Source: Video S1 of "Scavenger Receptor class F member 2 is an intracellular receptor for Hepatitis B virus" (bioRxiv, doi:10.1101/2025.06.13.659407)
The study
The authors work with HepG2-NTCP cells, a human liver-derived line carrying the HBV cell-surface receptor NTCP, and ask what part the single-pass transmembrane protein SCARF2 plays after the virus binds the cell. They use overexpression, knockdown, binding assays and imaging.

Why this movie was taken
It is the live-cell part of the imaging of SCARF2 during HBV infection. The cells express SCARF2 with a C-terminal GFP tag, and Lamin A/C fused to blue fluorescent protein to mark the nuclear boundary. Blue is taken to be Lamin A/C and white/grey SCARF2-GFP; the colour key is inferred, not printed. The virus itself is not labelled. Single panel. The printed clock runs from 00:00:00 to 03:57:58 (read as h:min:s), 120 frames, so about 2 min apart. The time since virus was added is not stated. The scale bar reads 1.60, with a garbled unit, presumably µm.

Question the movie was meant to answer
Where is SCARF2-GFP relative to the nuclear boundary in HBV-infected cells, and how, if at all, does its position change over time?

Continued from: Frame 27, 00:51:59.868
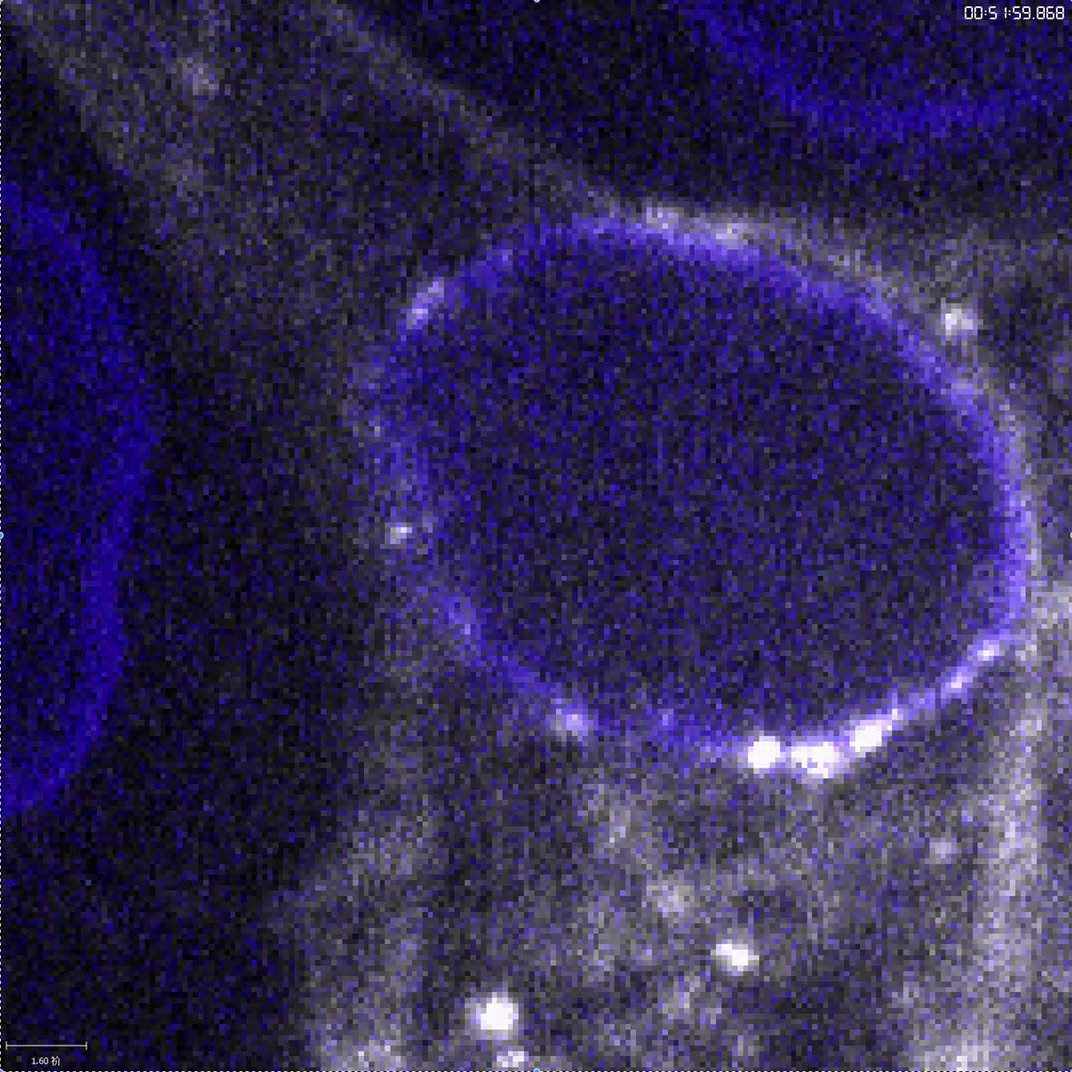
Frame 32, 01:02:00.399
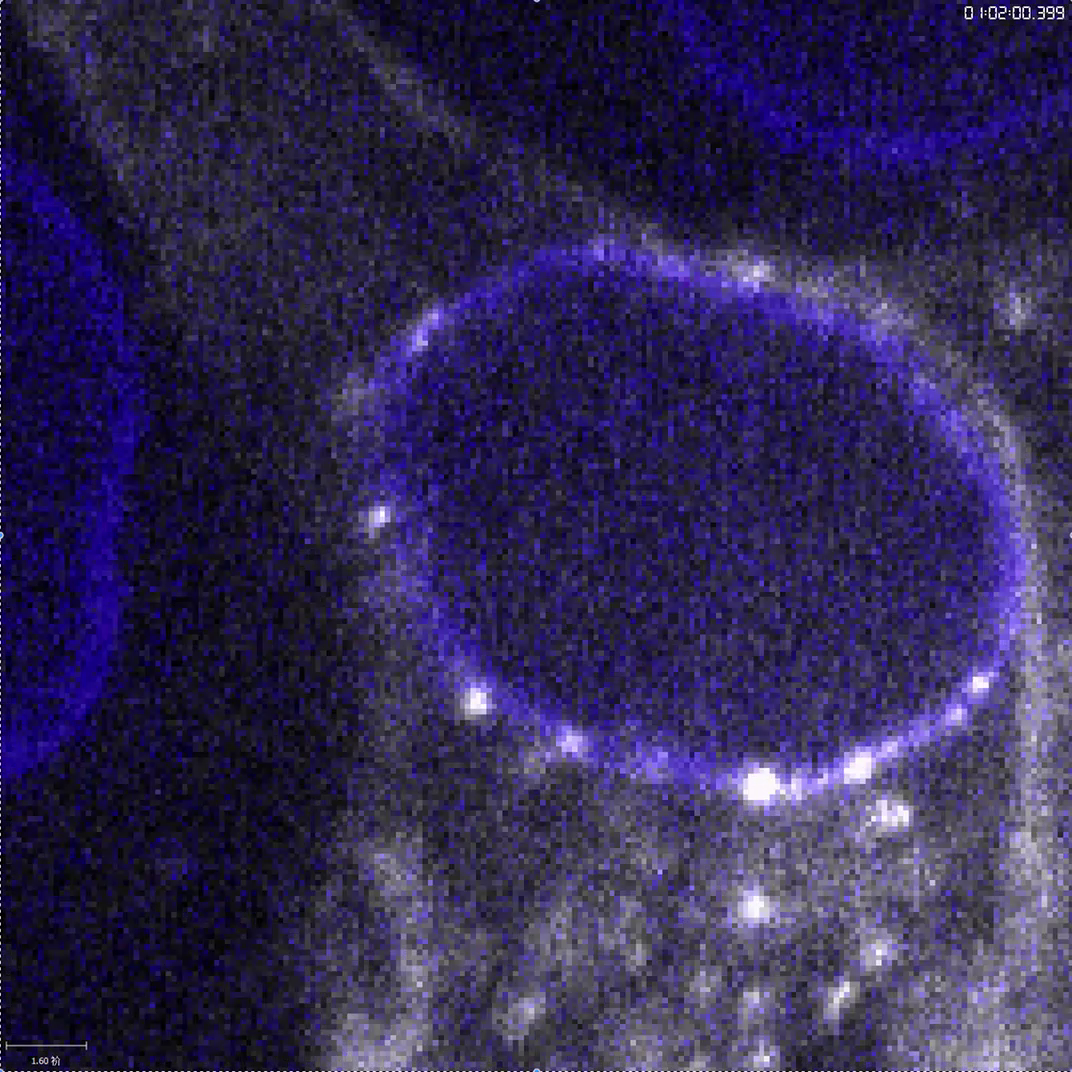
The SCARF2 gain at the middle envelope site does not last, so its settling there was transient rather than capture. By 54 minutes the broad patch has become a faint spot beside an elongated right spot, and by 56 only a thin rim links the outer two. The extra SCARF2 may have slid along the membrane into the right site, then dispersed or left focus; that site shows no lasting gain. The outer pair still moves with the lamina as the nucleus shifts, which leaves them as the durable anchors.

On the lower-left envelope, a bright body appears at 54 minutes. The corner spot, about 3 µm away, brightens at 56, shows a second body beside it at 58, and is single again at 60. By 62 a bright body is back up the flank. One carrier shuttling along the nuclear surface, perhaps on perinuclear microtubules, would explain this; so would successive visitors. Another body now lies just below the right anchor, apparently separate from it. The nucleoplasm still gains no distinct SCARF2.

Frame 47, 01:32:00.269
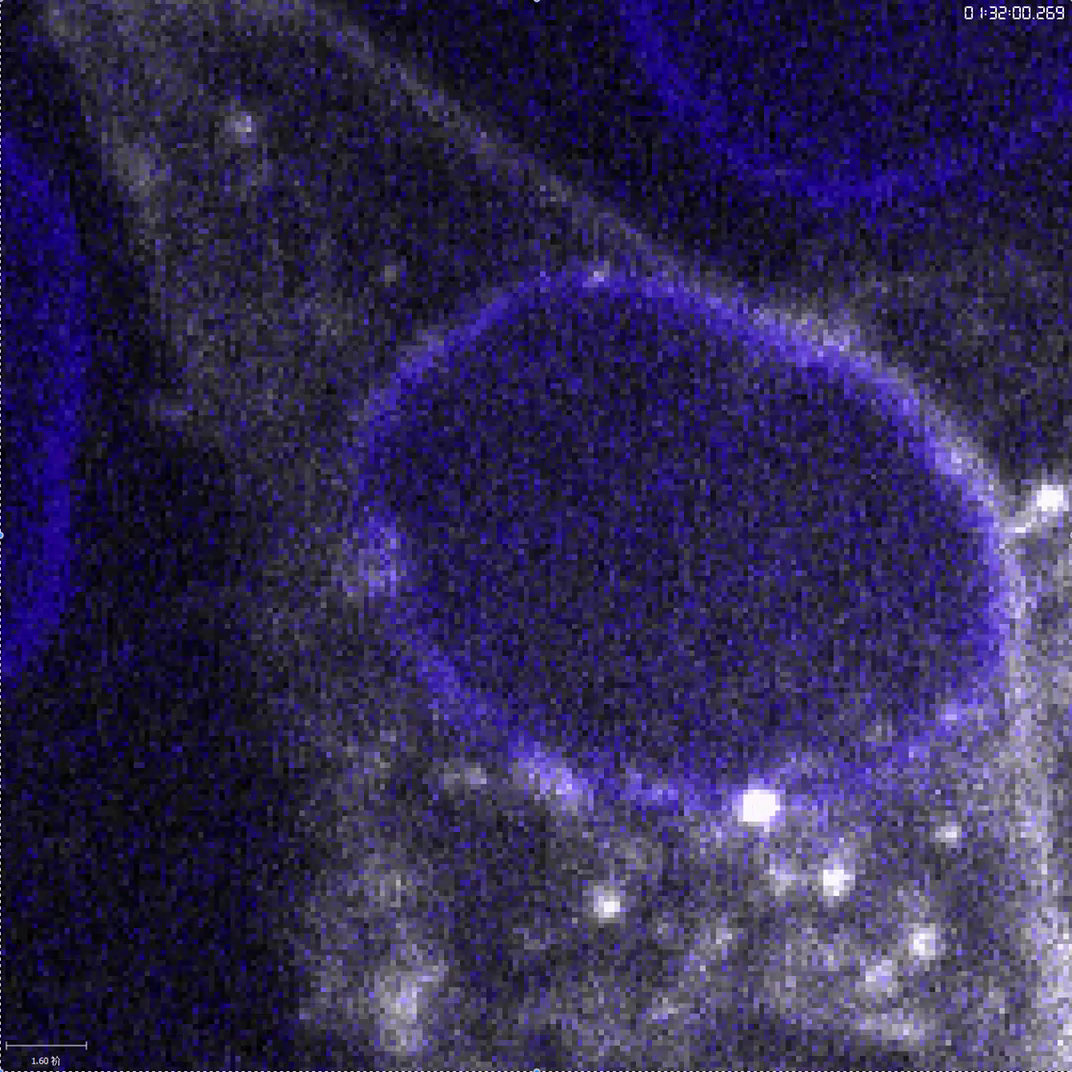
SCARF2-GFP at the envelope becomes dominated by one durable bright focus, because other bright sites dim or disperse while a weaker rim remains. The left underside focus stays bright throughout. The right one, which I called a durable anchor, was wrongly classed: it smears along the lamina by 68 minutes and is indistinct by 72. A bright spot beside the left focus at 76 minutes has left the lamina by 78, when a body lies just below, so it looks like another brief visit. Puncta on the left flank also fade. Two weaker sites keep their places: the spot on the left underside, at the same lamina position since about 28 minutes, and one at the lower-right bend, since about 46. Membrane spreading, carrier departure or focus drift could explain the losses, but general bleaching alone fits poorly with the focus that stays bright.

By 88 to 92 minutes that focus sits slightly on the cytoplasmic side of a blurred, probably folded lamina, which favours a docked compartment over nuclear entry. Motile bodies still populate the nearby cytoplasm, and on the right flank an elongated body reaches toward the rim, possibly from the neighbouring cell. From about 76 minutes, faint SCARF2 puncta appear roughly 0.6 to 0.7 µm inside the lower-right underside lamina. They may be folds of the envelope; the deeper nucleoplasm gains no distinct SCARF2.

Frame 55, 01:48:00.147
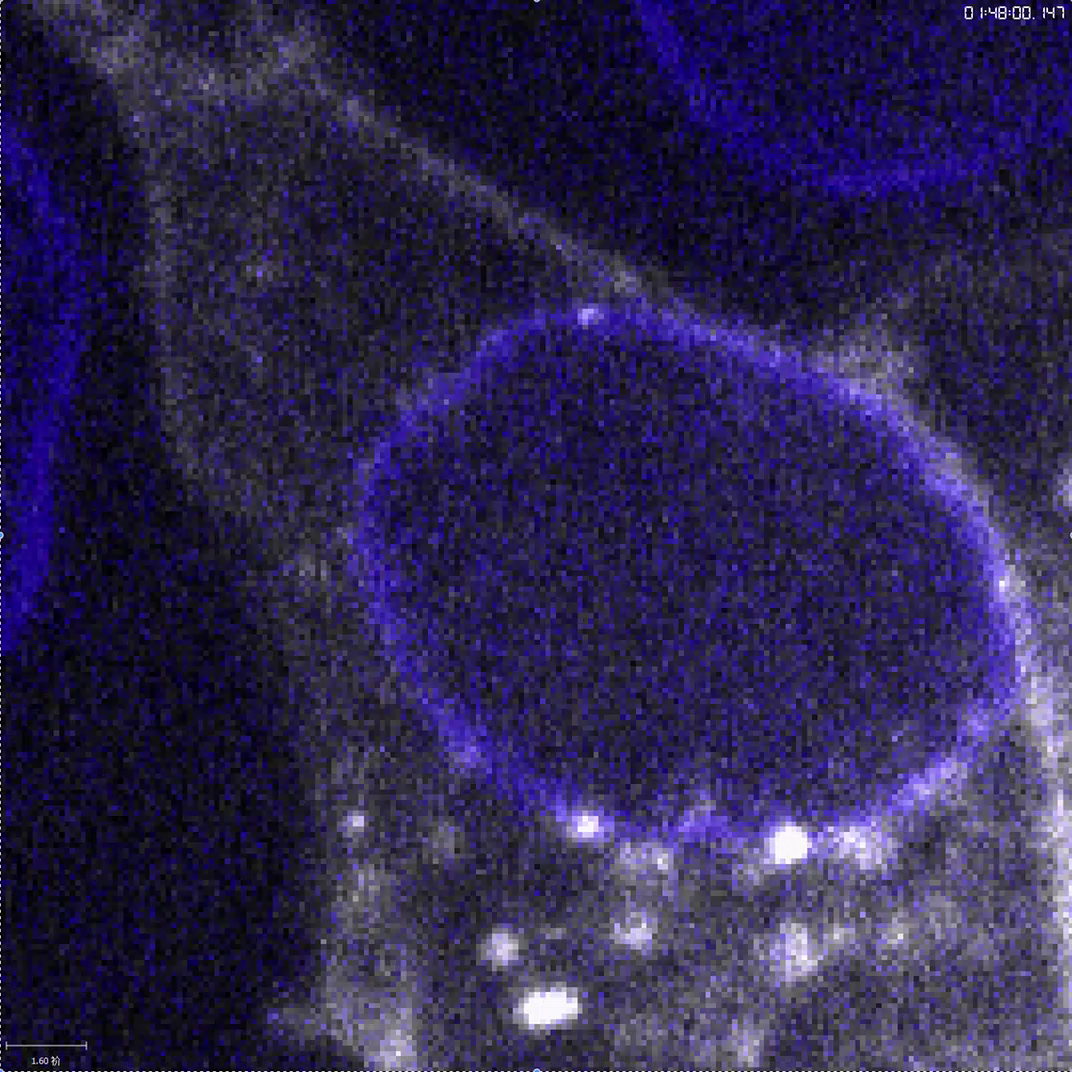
The lasting SCARF2 focus stays against the cytoplasmic face of the envelope and moves with the shifting nucleus, which again supports a tethered compartment. Bodies to its left form a bright spot at 94 minutes and weaker spots by 98 to 100, and by 108 the older left-underside site has brightened, so turnover continues around this stable site. On the right underside, a carrier near the nucleus at 100 minutes touches the lamina at 102, but no distinct body remains there by 106.

The strongest candidates so far for SCARF2 inside the nuclear boundary appear along the same stretch of lamina. Two small puncta, about 0.6 and 0.7 µm inside it, keep fixed positions relative to the envelope sites from 94 to 106 minutes and are clearest at 94 to 104. Both are lost in noise at 108, as the lamina becomes a thinner, sharper line. Holding one place while the nucleus moves is unlike a body travelling inward. A small envelope invagination, or an envelope spot on a slope just above or below the focal plane, explains it better. The deeper nucleoplasm gains no distinct SCARF2, while large bright bodies gather farther out in the cytoplasm, probably endolysosomal.

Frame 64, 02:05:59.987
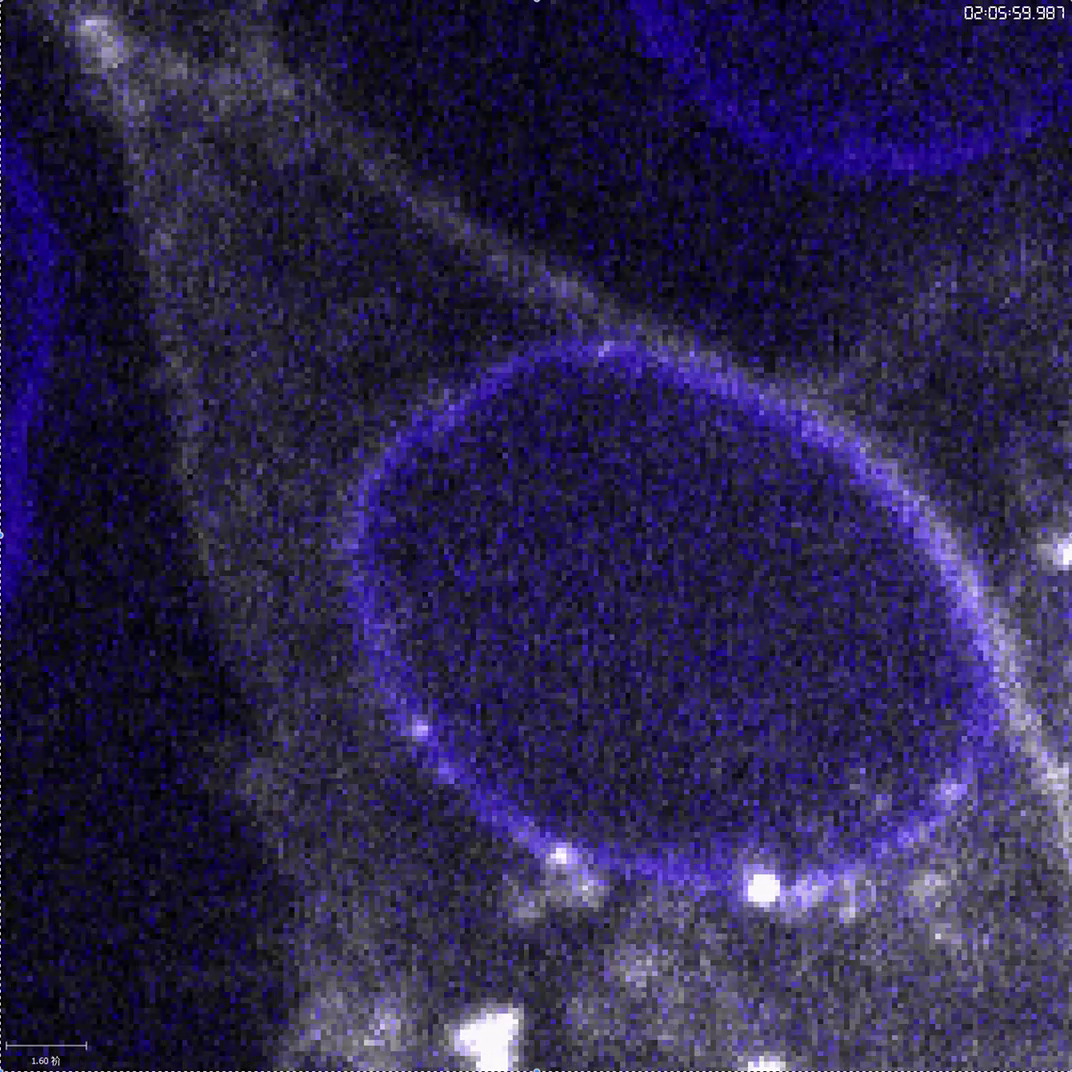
The persistent SCARF2 focus remains docked at the envelope, and several weaker sites now keep fixed places beside it. It moves with the underside as the nucleus shifts about 0.8 µm toward the cytoplasm-rich side, again indicating a tether. A new lower-left flank spot appears from about 01:50 and remains at 02:06. The lower-right spot, at its position since about 00:46, is distinct through most of this interval, and a small spot at the top of the nucleus keeps its place too. The left-underside spot fades around 01:54 to 01:56 and is distinct again by 01:58 to 02:00 at the same position, so that site persists while its contents exchange or refocus.

The faint punctum about 0.6 µm inside the lower-right lamina is back by 01:54, in the same place relative to the envelope sites, and shows in most frames to 02:06 although the lamina there is fairly thin. A broad tilted edge alone explains such a fixed spot poorly. A small invagination, or an envelope spot just out of the focal plane, fits better; limited nuclear entry remains possible. It is near noise in single frames, and the deeper nucleoplasm shows no accumulation.

The right-flank SCARF2 band continues the cell-edge line and diverges from the lamina at its lower end, so at least part is plasma membrane rather than perinuclear ER.

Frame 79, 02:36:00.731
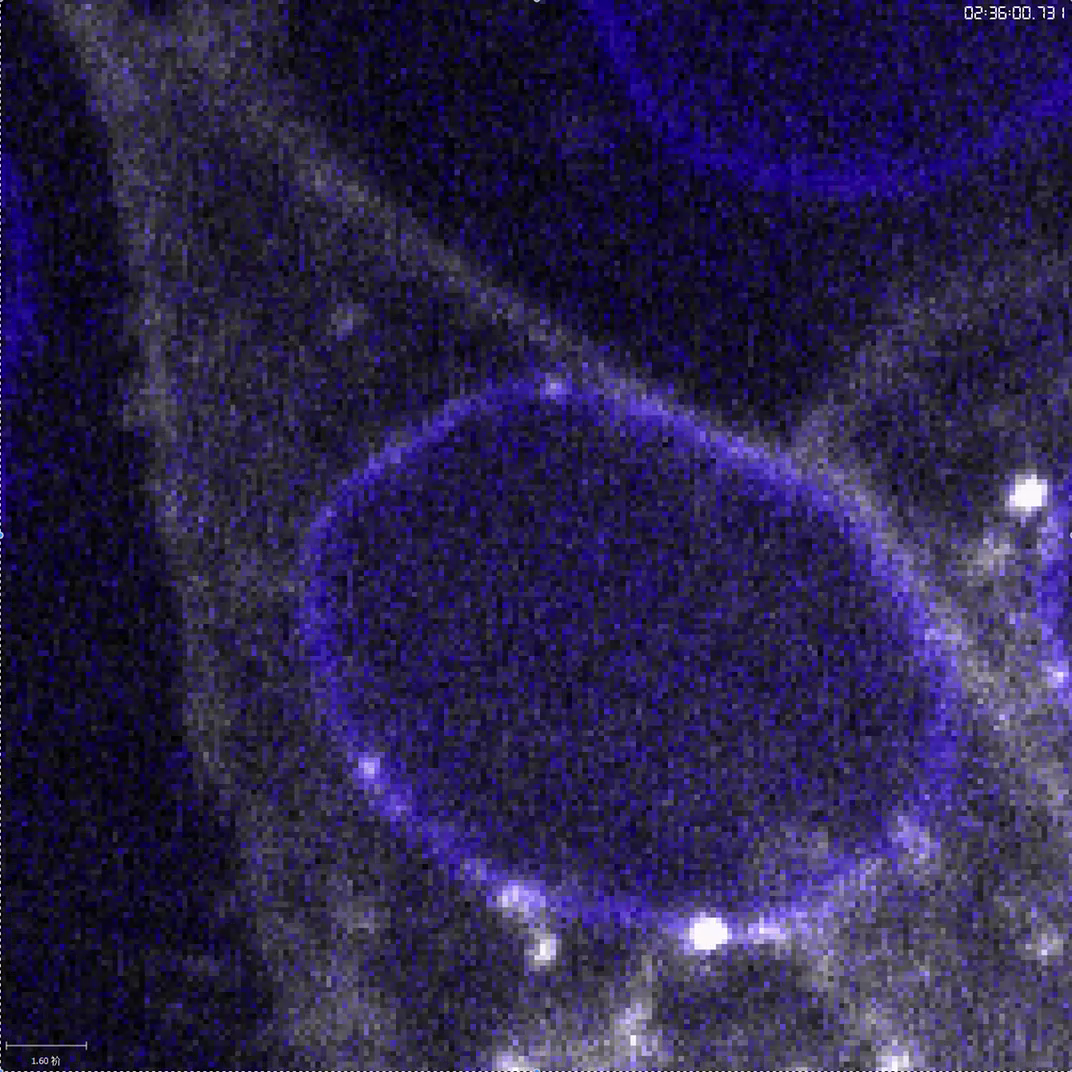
SCARF2 sites at the envelope keep their order and spacing along the lamina for this half hour, while carriers come and go around them. The brightest underside focus never leaves the lamina, and the left-underside, lower-left, lower-right and top spots recur at similar positions. The upper neighbour's nucleus shifts about 1.0 µm alongside this nucleus's 1.2 µm, so co-movement in this interval adds little evidence of tethering; the sites' persistence among mobile carriers is the better evidence.

At the lower-left flank, a bright body touches the lamina at 02:14 to 02:16, then from 02:18 sits about 1.2 µm farther up the flank, on or just outside the lamina. It stays near there until about 02:30, fades by 02:32, and leaves only the original spot by 02:36. This fits one carrier sliding along the nuclear surface and lingering for roughly 15 minutes, longer than most visits, although successive carriers remain possible.

The punctum just inside the lower-right lamina keeps its place in every frame, with a hazy patch around it at 02:36. Persistence at one point favours a local invagination or an envelope spot just out of focus, though limited nuclear entry remains possible; the deeper nucleoplasm stays clear.

The right-flank bodies now lie beyond the cell border, beside the neighbour's nucleus, so they probably belong to that cell.

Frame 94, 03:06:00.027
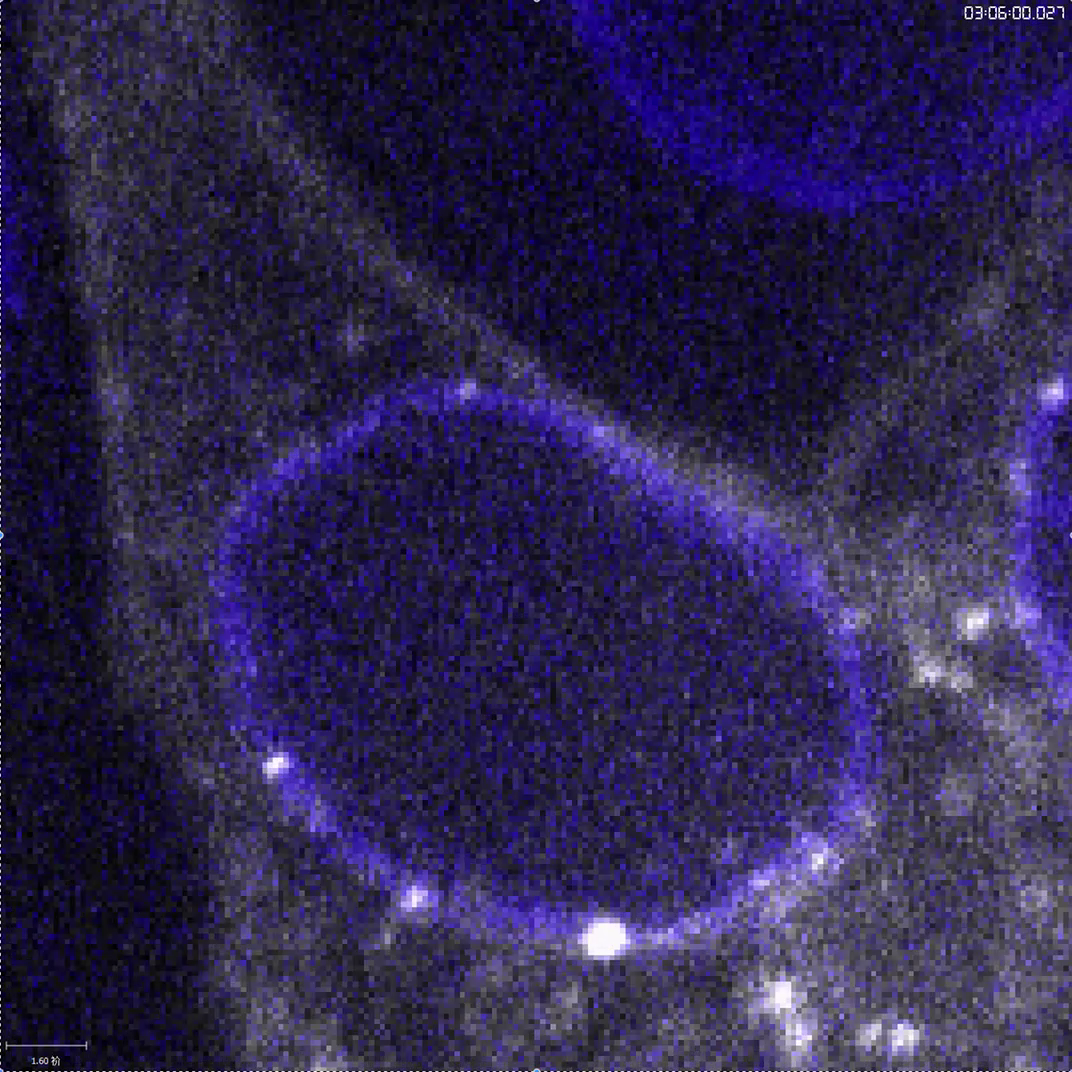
The SCARF2 sites at the envelope now pass a stronger test of attachment, because this nucleus moves differently from its surroundings. It slides about 1.7 µm toward the left cell edge, while the upper neighbour's nucleus shifts only about 0.4 µm and the cell borders also lag. The brightest focus and the top, lower-left, left-underside and lower-right spots all travel with the lamina and keep their order, with spacings steady to about 0.2 µm. This supports tethering to envelope or perinuclear ER.

The body beside the left-underside spot shrinks to a faint tail, while the lower-left spot sharpens from about 02:46. SCARF2 along the right border separates from the receding nucleus, supporting plasma membrane there. Bodies gather near that border from 02:52, though their owner cell is unclear. A patch on the upper-right lamina at 02:56 is gone by 03:00.

The haze inside the lower-right lamina clears, but one punctum about 0.6 µm inside it stays at the same place relative to the envelope sites and rides with the nucleus to 03:06. That makes it part of the nucleus or its envelope, most simply a small fold, rather than a carrier on its way in. Lamin A/C is not clearly raised around it, so a lamina-lined recess is not shown. The deeper nucleoplasm gains no distinct SCARF2.

